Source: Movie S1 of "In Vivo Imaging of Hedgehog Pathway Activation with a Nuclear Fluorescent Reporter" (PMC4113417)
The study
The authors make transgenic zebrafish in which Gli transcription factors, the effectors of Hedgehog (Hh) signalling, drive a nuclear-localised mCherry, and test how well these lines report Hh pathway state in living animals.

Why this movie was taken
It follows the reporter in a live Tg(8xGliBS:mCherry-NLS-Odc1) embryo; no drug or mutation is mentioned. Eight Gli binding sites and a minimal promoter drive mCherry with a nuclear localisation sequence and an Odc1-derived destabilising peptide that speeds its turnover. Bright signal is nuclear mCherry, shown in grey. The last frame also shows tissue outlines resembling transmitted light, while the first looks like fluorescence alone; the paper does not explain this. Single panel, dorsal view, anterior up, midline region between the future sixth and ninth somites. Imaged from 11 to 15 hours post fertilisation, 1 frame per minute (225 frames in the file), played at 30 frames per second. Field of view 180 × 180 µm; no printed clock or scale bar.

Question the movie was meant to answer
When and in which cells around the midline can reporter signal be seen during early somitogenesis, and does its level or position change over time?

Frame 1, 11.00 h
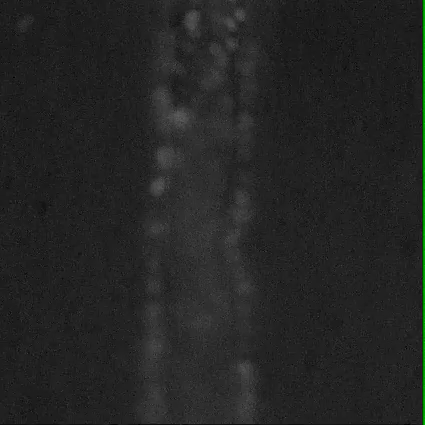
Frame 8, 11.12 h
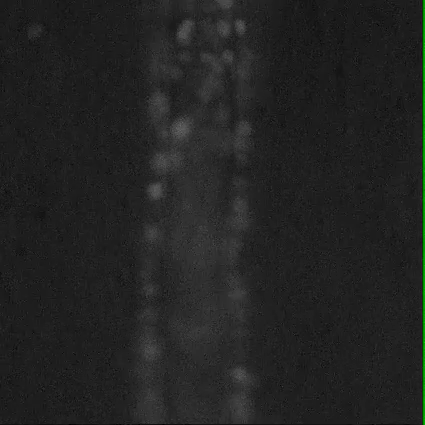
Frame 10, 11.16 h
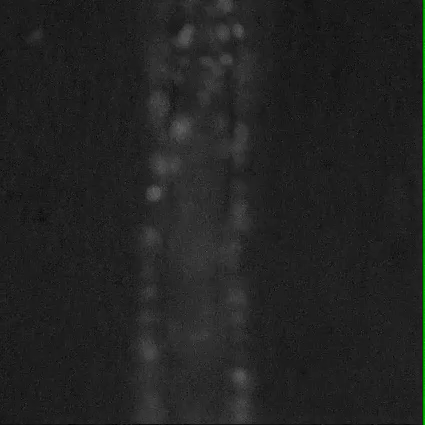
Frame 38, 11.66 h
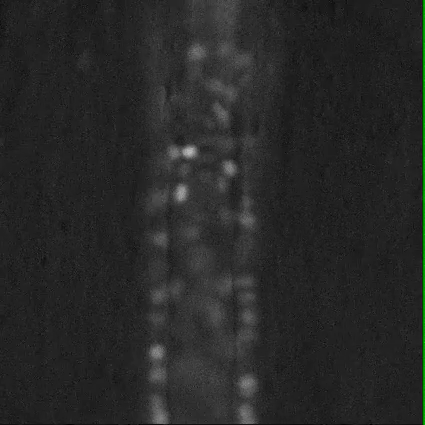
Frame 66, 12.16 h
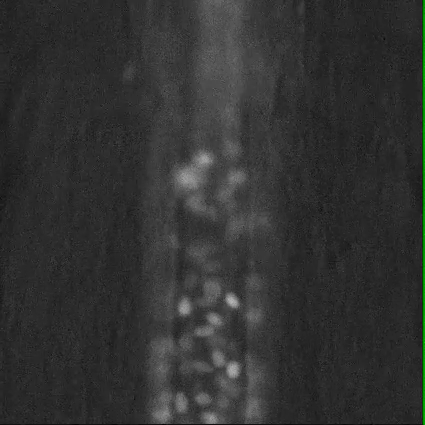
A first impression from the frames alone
A lone reporter-positive cell crosses tens of micrometres of reporter-negative tissue toward the midline. Seen: one dim labelled nucleus starts nearly 60 µm from the nearest row. It approaches almost steadily to about 14 µm by 12.16 h, while also moving posteriorly by about 20 µm. Net approach is roughly 40 µm/h, and it seems to slow near the end. It stays visible while adaxial-like nuclei at the same level blur as focus shifts, so it may lie in a more dorsal layer such as the neural plate or its border; this is inference. Established: lateral cells converge dorsally at this stage, and Hedgehog range from the midline is short. That leaves unexplained why only this cell carries reporter. Options are an early or escaped responder, a cell that met ligand elsewhere, Hedgehog-independent transgene expression, or an autofluorescent or phagocytic cell. Its brightness holds for over an hour despite the destabilised reporter, which hints at ongoing expression or a non-mCherry source.

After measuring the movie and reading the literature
One glowing cell moves in toward the midline
In one zebrafish embryo a single faintly glowing nucleus starts about 54 µm outside the zone where the Hedgehog reporter is otherwise seen and reaches its edge in about 80 minutes, at a pace known for neural tissue but about twice that of the faint texture around it; the movie cannot say what the cell is or why it glows.

At the start of somite formation, Hedgehog from the midline switches on the reporter in two rows of muscle precursors and the neural cells above them. The first reader noticed one faint nucleus far outside this zone, moving in. That holds, for one cell in one embryo. It is nucleus-sized, stands about 9-18 s.d. above the lateral field until about frame 69, and closes from 54 to 6 µm from the edge of the labelled row. Two of two labelled nuclei tracked at the anterior end share its posterior shift, but the rows do not share its medial motion, so drift is excluded.

What tissue it belongs to was not settled. For the ordinary reading, its speed (0.69 µm/min) and straightness (0.97) resemble published neural plate convergence: persistence 0.92 at 10.5-11.5 hpf, 0.87 µm/min from 12 hpf, about 1 µm/min at the hindbrain surface. Enveloping-layer nuclei stay put in that work. Against it, I tested whether the cell moves with the faint texture immediately around it. It does not: it was faster in 16 of 16 windows, median 38.5 against 17.8 µm/h, and texture further back gave the same 17.8. The texture may be a slower layer, and it matches poorly (0.51 against 0.92 for the cell), yet plate and mesoderm are reported to move together until 11.5 hpf. Focus does not rescue the argument: contrast is anticorrelated with sharpness of anterior midline nuclei, but its relation to lower midline nuclei is weak and reverses early on. Passive neural convergence remains my best single guess, at about even odds; an individually migrating cell is a serious rival.

Why it glows is untested. It starts at a quarter to two-fifths of the brightness of six labelled nuclei and rises about 1.4-fold in raw contrast, against 1.6- and 2.4-fold in two row nuclei, with focus confounding. Another Gli-dependent mCherry line carries maternal reporter message and low, broad early expression, and its authors could not exclude Gli-independent output. Leaky or residual reporter is therefore at least as likely as an outlying Hedgehog response. With one channel, autofluorescence stays possible.

The paper does not mention the cell, though Figure 3B shows it faintly and the letter 'A' covers or adjoins its place in Figure 3A. Movie S2 lacks such a cell but starts too late to test recurrence. Heterogeneous Hedgehog responses in tracked neural progenitors are already in print. What is left is one real, unexplained cell.

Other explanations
1) Individually migrating cell of any type: about 35% in total. For: 16 of 16 windows faster than visible surroundings, and different posterior motion. Against: speed and persistence also fit passive plate convergence. Within this: endoderm converges toward the midline at early somitogenesis, but lies beneath mesoderm, and depth is not resolved here; angioblast migration was filmed from the 10-somite stage, later than this event; germ cell or crest untested. Migration driven by Hh activation specifically: about 5%. 2) Autofluorescent, dying or phagocytic cell: about 10%, overlapping with rival 1. For: one channel; broadens and dims at frames 72-77. Against: stable nucleus-sized oval. 3) Enveloping layer: about 3%; those nuclei are reported largely immobile. 4) Earlier ligand contact nearer the midline: weak, the track points back to a more lateral origin (inference), although Hh transcripts begin in dorsal mesoderm at 7 hpf. 5) Imaging artefact or drift: about 1%; labelled rows do not share the medial motion.

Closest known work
Nearest: PMC4022452 (opened, passages): neural plate nuclei converge at 10.5-13 hpf with similar speed and persistence, enveloping layer immobile; no Hh reporter, and plate and mesoderm move together, unlike my cell versus texture. PMC12509490 (opened, passages): hindbrain plate cells converge at about 1 µm/min; no Hh reporter. PMC13082785 (opened, passages): ptch2:kaede neural progenitors tracked singly moving to the midline, with heterogeneous Shh responses; the passages I read describe no isolated responder about 50 µm out. PMC3006388 (opened, passages): Gli-dependent mCherry line with maternal transcript and low broad early expression; different line, no single-cell tracking. PMC5450312 (endoderm) and PMC8863375 (angioblasts) opened as rivals. PMC6733594 and PMC3369957 as abstracts only. Left as new: one unexplained lateral labelled nucleus and its track.

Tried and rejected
Drift: rejected. Noise: rejected. More lone nuclei: none convincing, with the same filter detecting the known cell. Co-movement with surrounding texture: tested and failed, 16 of 16 windows. Dorsal depth from focus: tested, not supported beyond a difference from anterior midline nuclei. Tracking past about frame 77: rejected, tracker latches onto band edges. First tracking script gave no output and was rerun (replaced by 11). Movie S2 as control: mistimed. Steady brightness as proof of ongoing transcription: rejected, no half-life measured; maturation and focus confound.

